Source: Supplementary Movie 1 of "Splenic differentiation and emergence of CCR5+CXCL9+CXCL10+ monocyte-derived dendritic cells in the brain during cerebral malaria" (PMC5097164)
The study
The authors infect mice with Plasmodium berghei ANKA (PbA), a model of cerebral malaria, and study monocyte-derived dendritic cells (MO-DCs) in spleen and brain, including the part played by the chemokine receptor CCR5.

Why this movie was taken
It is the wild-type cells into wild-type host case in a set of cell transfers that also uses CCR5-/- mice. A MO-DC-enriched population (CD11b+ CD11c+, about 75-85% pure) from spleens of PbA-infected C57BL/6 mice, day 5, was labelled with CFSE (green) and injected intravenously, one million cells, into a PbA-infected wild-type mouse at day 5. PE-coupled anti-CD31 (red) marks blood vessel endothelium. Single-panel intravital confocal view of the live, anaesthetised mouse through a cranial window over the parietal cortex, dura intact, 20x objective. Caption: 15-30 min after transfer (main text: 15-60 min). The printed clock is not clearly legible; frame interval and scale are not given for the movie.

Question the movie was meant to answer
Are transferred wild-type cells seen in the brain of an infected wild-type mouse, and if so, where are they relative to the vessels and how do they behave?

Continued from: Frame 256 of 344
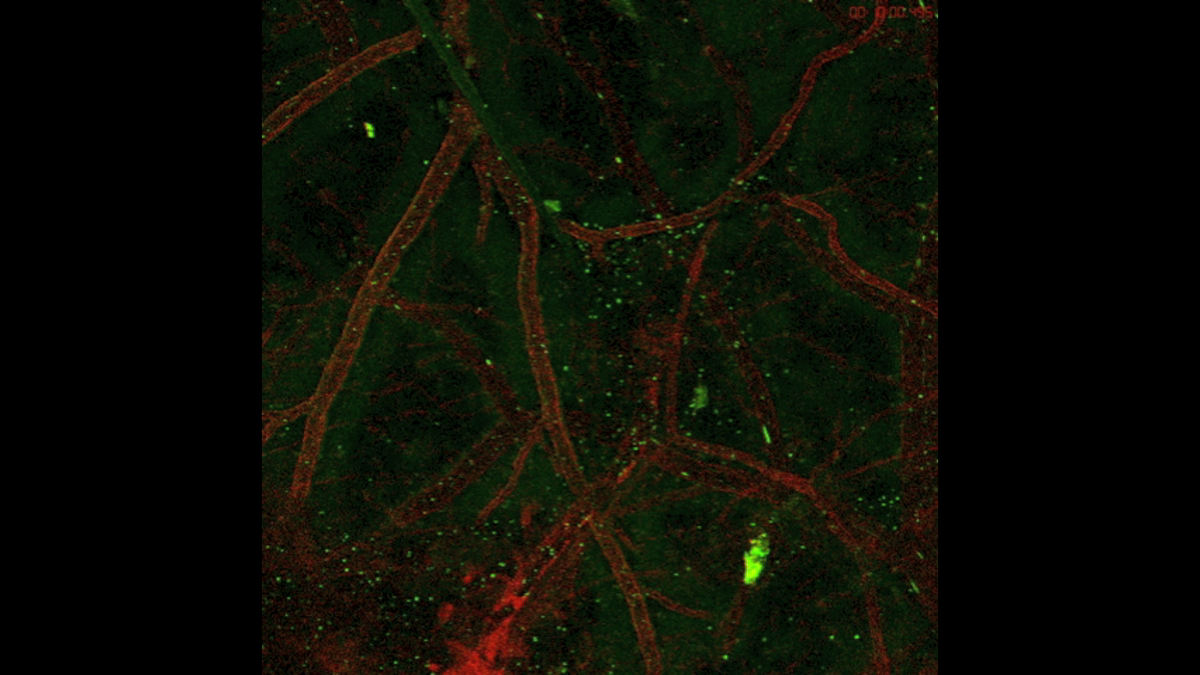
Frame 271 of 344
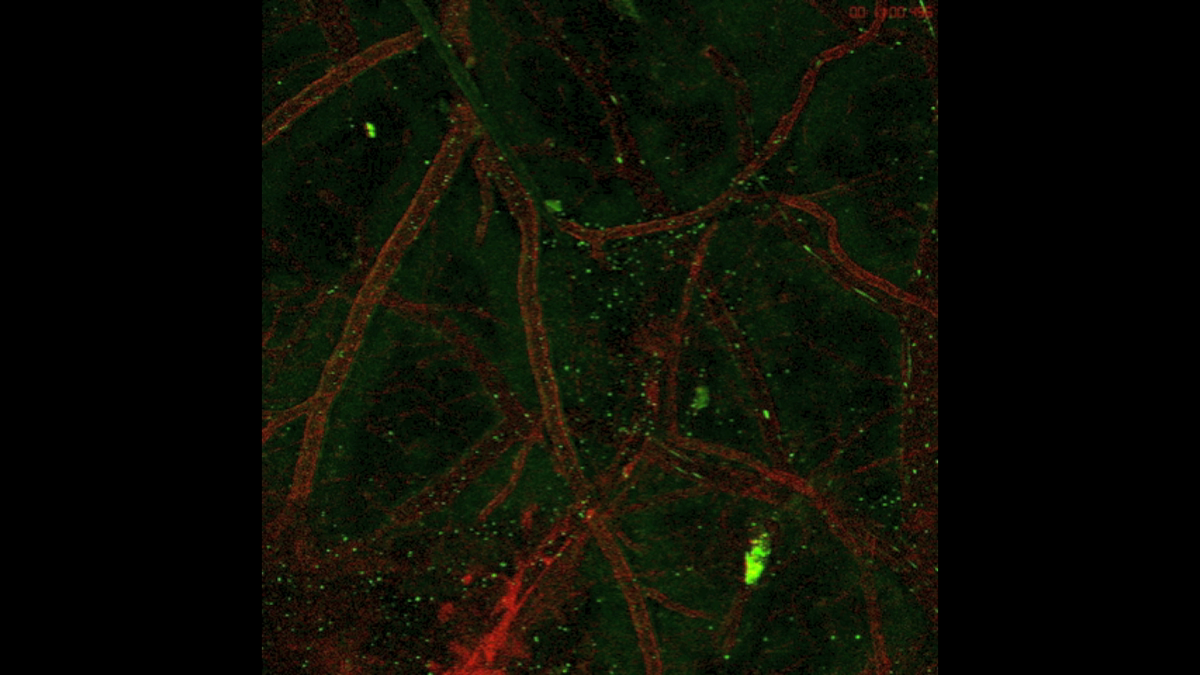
Blood flow continues to deliver CFSE-labelled cells to changing branches, while the arrest candidate resists removal. Thin parallel streaks have returned at the start of the lower-right branch, and others lie along the curved right-hand branch and the right-margin vessel. The streak in the faint descending vessel has gone; a shorter body nearby could be that cell moving slowly or another passing through.

The compact body in the upper central vessel persists for an eleventh scan, ten minutes by the clock, while another elongated body appears along the same lumen. Adhesion remains favoured, with autofluorescence still possible.

The gap in the dense CD31 signal has closed and compact CD31-positive spots have appeared nearby, too fast for endothelial remodelling. This is more consistent with shifting labelled material, perhaps antibody aggregates or CD31-bearing platelets or leukocytes, with some focal change. A cluster in the adjacent narrow vessel has dispersed or been replaced, whereas surrounding bodies hold their pattern; none visibly crosses endothelium.

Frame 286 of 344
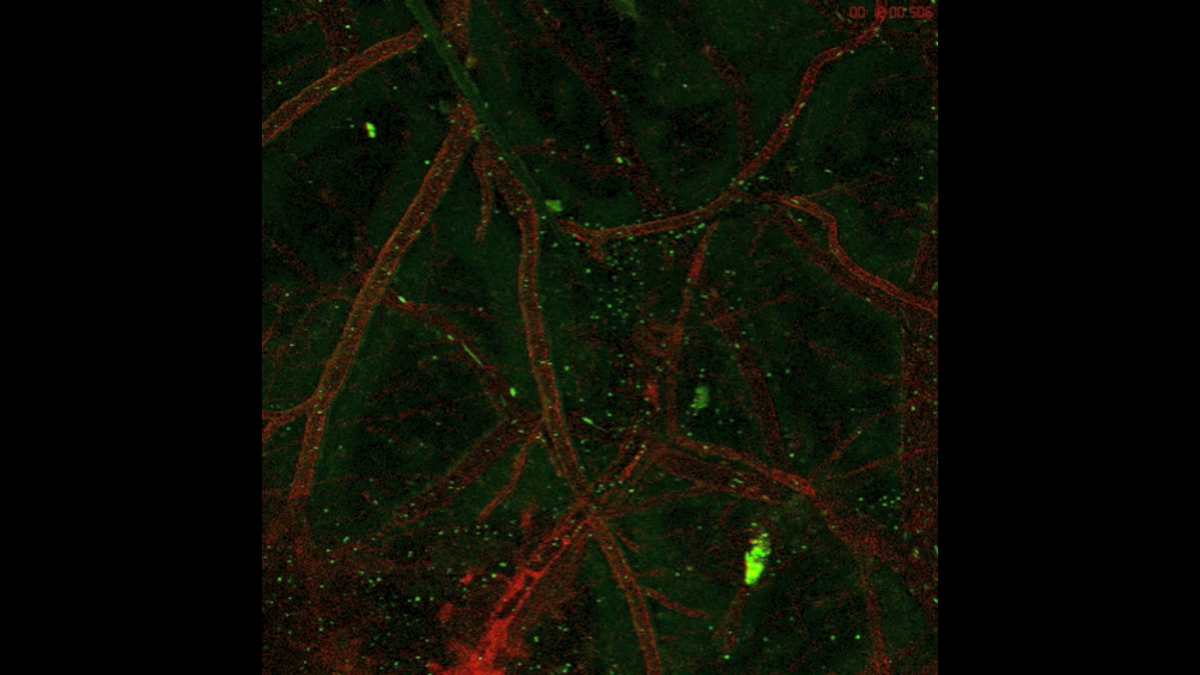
Blood flow keeps redistributing the CFSE-labelled cells, and again the emptied vessels retain few. The thin vessel feeding the central one, nearly empty before, now carries a long streak and several elongated bodies. The streaks along the curved right-hand branch and right-margin vessel have gone, and only short ones remain in the lower-right branch. The body in the faint descending vessel has also left, so it was passing or only briefly slowed.

The compact body in the upper central vessel holds for a twelfth scan, while the elongated body further along that lumen has gone. This still favours adhesion, although lasting immobility without crawling equally suits autofluorescence.

The two CD31-positive strands beside the patch are now joined by a bridge. A compact CD31 spot also lies closer to the vessel junction than the one in the last scan, by a little over one width of the central vessel, as if it had been carried that way. Labelled material, perhaps platelets, leukocytes or antibody aggregates, is probably moving along the vessel; a focal shift may contribute. Many neighbouring bodies stay fixed while cells in the narrow vessel change. One new spot overlaps the patch, but no wall crossing is visible.

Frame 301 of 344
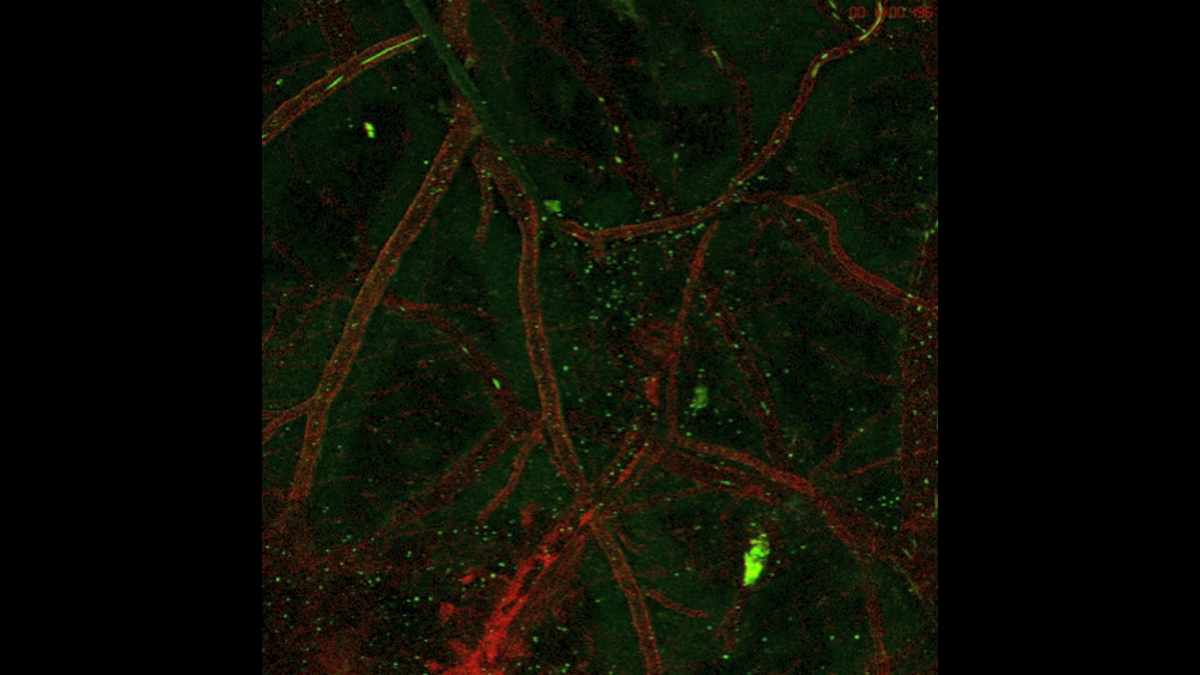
Blood flow has sent the CFSE-labelled cells into another set of branches. Long streaks now lie in the upper-left vessel and along the branch climbing to the upper right, with a shorter one in the faint vessel descending nearby. The thin vessel feeding the central one has lost its long streak and keeps only a few bodies, one close to but displaced from an earlier position, so it may be a slow cell or a new arrival.

In the upper central vessel, the compact body holds for a thirteenth scan, while another elongated body appears along the same lumen. Adhesion without visible crawling remains favoured, though autofluorescence is not excluded.

The CD31-positive material is creeping toward the vessel junction. The bridge between the strands has advanced by a little under one width of the central vessel in a minute, and the bright spot ahead of it has gone slightly further and now sits at the junction. Adjacent CD31 patches and fixed bodies barely change, making focal shift a weaker explanation; platelets, leukocytes or antibody aggregates are probably moving along the vessel, far more slowly than the streaking cells. The spot overlapping the patch has gone, and no cell is seen crossing endothelium.

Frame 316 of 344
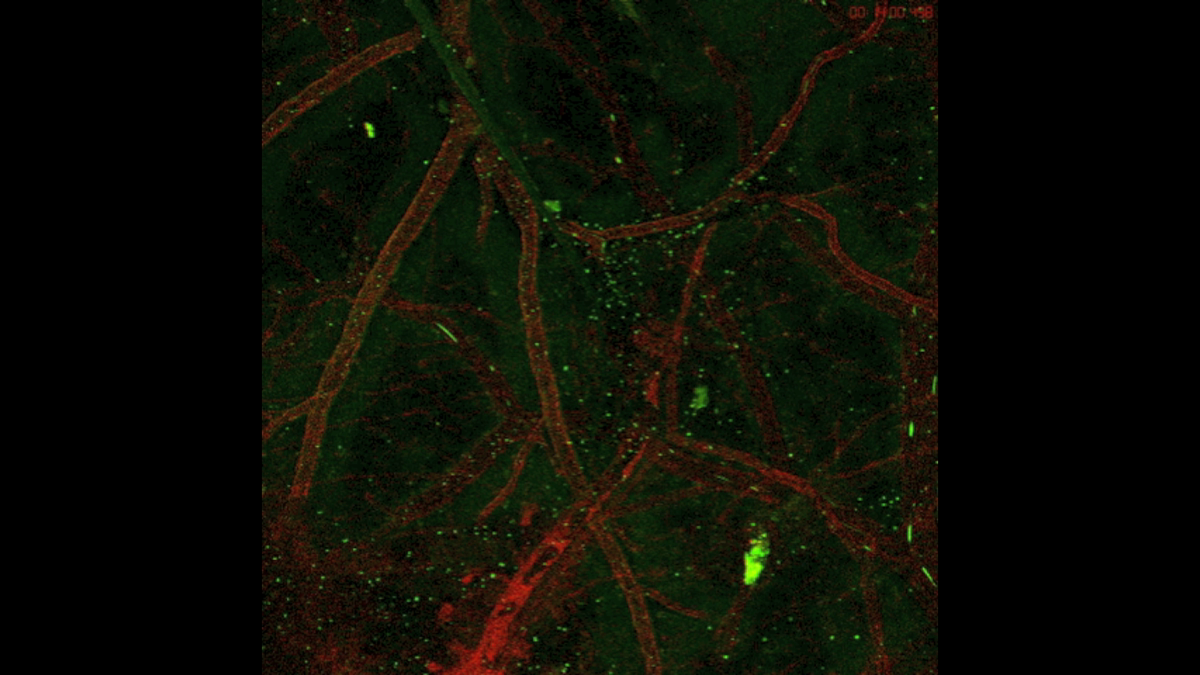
The circulating CFSE-labelled cells have turned over once more, while the arrest candidate stays. Long streaks have left the upper-left vessel and the branch climbing to the upper right. New ones lie in the right-margin vessel and along the thin feeding vessel, whose earlier bright body is gone, and short ones lie in the lower-right branch. That bright body was therefore not firmly attached.

In the upper central vessel, the compact body holds for a fourteenth scan, thirteen minutes by the clock, while the elongated bodies further along the lumen have been replaced by another. Adhesion without crawling remains favoured, with autofluorescence still possible.

The CD31-positive strands now enclose two dark gaps. The bridge seen in the last two scans has advanced again by about the same step and forms a cap nearer the junction, where the leading bright spot has dispersed. Nearby patches and scattered bodies stay fixed, so this is probably loose material creeping along the vessel, perhaps platelet or antibody aggregates. In PbA infection, platelets and leukocytes are known to adhere in pial venules (PMC3118350), but none are identified here. No cell is seen crossing endothelium.

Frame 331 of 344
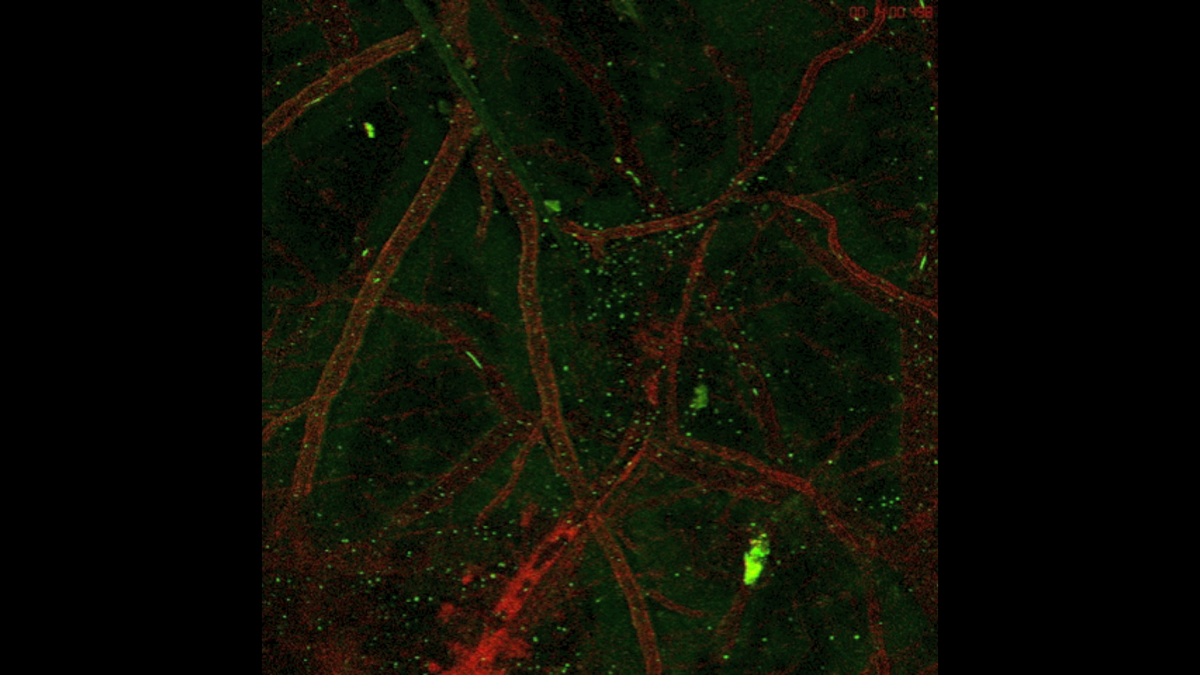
Loose CD31-positive material keeps advancing along the vessel. The cap, with its enclosed gap, has moved toward the junction for a third minute running, each step a little under one width of the central vessel, leaving a break behind it while the separate CD31 patches alongside stay put. The direction is therefore toward the junction. Beyond the junction, bright segments have been replaced by a thin continuous thread. So slow an advance differs from the blood flow that clears streaking cells within a scan, so the material may be dragging along the wall, lie in a sluggish vessel or spread beside it; platelets and antibody aggregates remain candidates.

The CFSE-positive body in the upper central vessel holds for a fifteenth scan, fourteen minutes, while an elongated neighbour has arrived; adhesion remains favoured and autofluorescence possible. Streaks have left most of the right-margin vessel and the lower-right branch. The streak further along the thin feeding vessel is probably another cell: one fast enough to streak would have left within a minute.

Scattered bodies remain fixed but have become more numerous since the start, by about a quarter after allowing for their overall brightening. Transferred cells may be lodging there, or the focus may have drifted slightly. No wall crossing is seen.

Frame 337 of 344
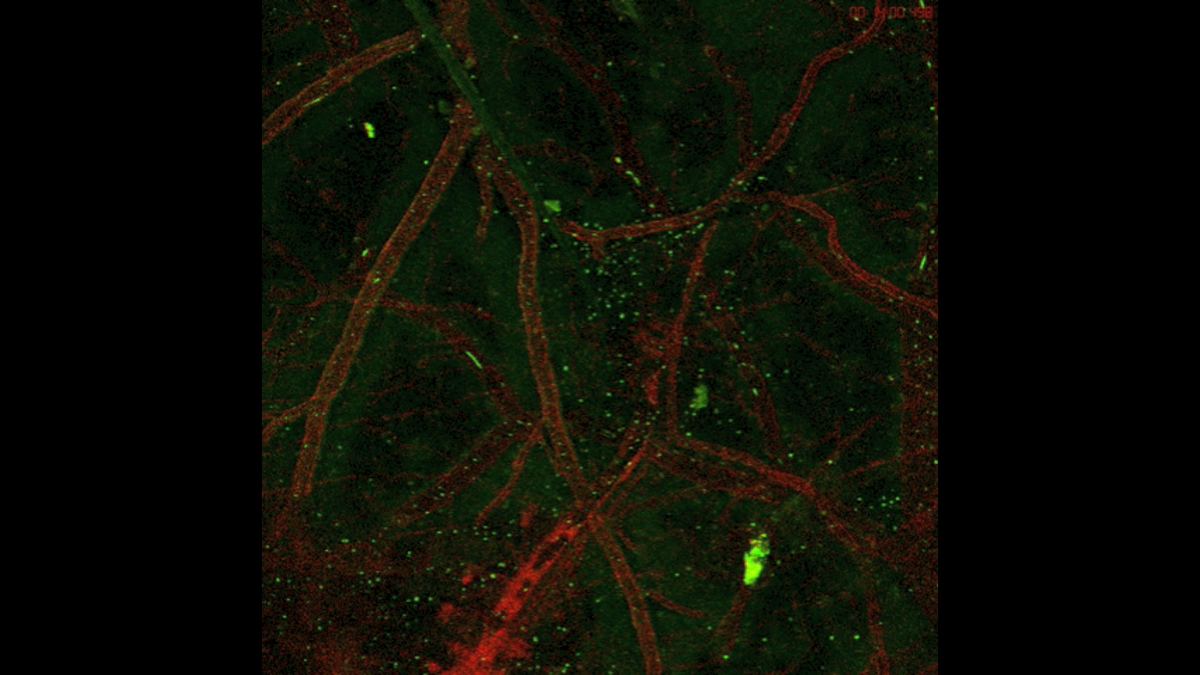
No new biological time has passed here. Even the streaks of CFSE-labelled cells in the thin feeding vessel and at the right margin are unchanged, although cells moving fast enough to streak could not stay in place, and the clock has not advanced. This is the same scan held on screen, so the CD31-positive strands cannot show whether they continue toward the junction. The body in the upper central vessel also gains no further support for adhesion; its record remains fifteen scans over fourteen minutes.

The evidence therefore stands as before. CFSE-labelled cells reach the cortical circulation of this infected wild-type host, and most in the outlined vessels are carried through between scans. One body there is probably arrested on endothelium, with autofluorescence not excluded. The many fixed bodies between vessels, now more numerous than at the start, could be lodged in small vessels, resident in meninges or tissue, or autofluorescent. No cell has been seen crossing a vessel wall.

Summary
CFSE-labelled MO-DC-enriched cells circulate through CD31-lined surface vessels of the infected cortex. Frames 121 to 331 hold fifteen scans, one per minute by the printed clock, so fourteen minutes; frame 337 repeats the last scan. Blood flow exchanges most cells between scans. Streaks fill and empty the thin feeding vessel (166, 181, 286), lower-right branch (196, 211) and right-margin vessel (241, 256).

A few positions hold. A compact body in the upper central vessel stays at the same site, equally bright, in every scan from 121 to 331, while other cells touch it (151, 166), pass it and leave. This suggests integrin-mediated arrest on inflamed endothelium, which the movie cannot show directly. Many bodies between outlined vessels also stay fixed, and their number grows by about a quarter, mostly before 256, after allowing for their general brightening. Dense CD31-positive material rearranges and then creeps along one vessel toward a junction. No cell visibly crosses a wall.

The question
Partly answered. CFSE-positive bodies are in the cortical vasculature of the infected wild-type host from frame 121. Streaks parallel to vessel walls and their replacement (166-196, 241-256, 316-331) show that most in outlined vessels are passing in blood. Frames 121-331 support one probable arrest, without visible crawling. The fixed bodies outside outlined vessels could be cells in small vessels, meninges or tissue, or autofluorescence, so extravasation into parenchyma is not shown. In another intravital study of PbA infection, host monocytes adhered in brain vessels but were not seen to extravasate over up to 1.5 hours (PMC4102563). CFSE does not prove each body is a MO-DC, because the transferred population was 75-85% pure. There is no pre-transfer baseline, and this movie alone cannot test CCR5.

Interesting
First, CD31-positive material forms strands, a bridge and gaps, and the bridge then advances toward the junction in three similar steps (286, 301, 316, 331), each a little under one width of the central vessel per minute. Neighbouring patches stay put, so I am fairly confident that material moves, but unsure of its identity. It may be platelet or antibody aggregates dragging along a wall or in a sluggish vessel, or leakage spreading beside it. Platelet labelling, a plasma dextran, isotype control and z-stacks would test this.

Second, the fixed bodies cluster below the horizontal branch and beside the dense CD31 patch, with no clear crawling. Their increase could be cells lodging, or a slow focal drift revealing more of them. Similar fixed bodies, also increasing, appear in a second wild-type movie and in one with CCR5-/- donor cells, so their presence alone does not show CCR5-dependent homing. Their signal in the two channels resembles that of flowing cells, which does not exclude autofluorescence. Imaging before injection, spectral separation and depth stacks would decide.

Third, the arrested body stays put while cells pass, suggesting local adhesive sites rather than stalled flow. Confidence is moderate for arrest, low for mechanism. Faster imaging, with ICAM-1 or VCAM-1 labelling and integrin blockade, could test it.

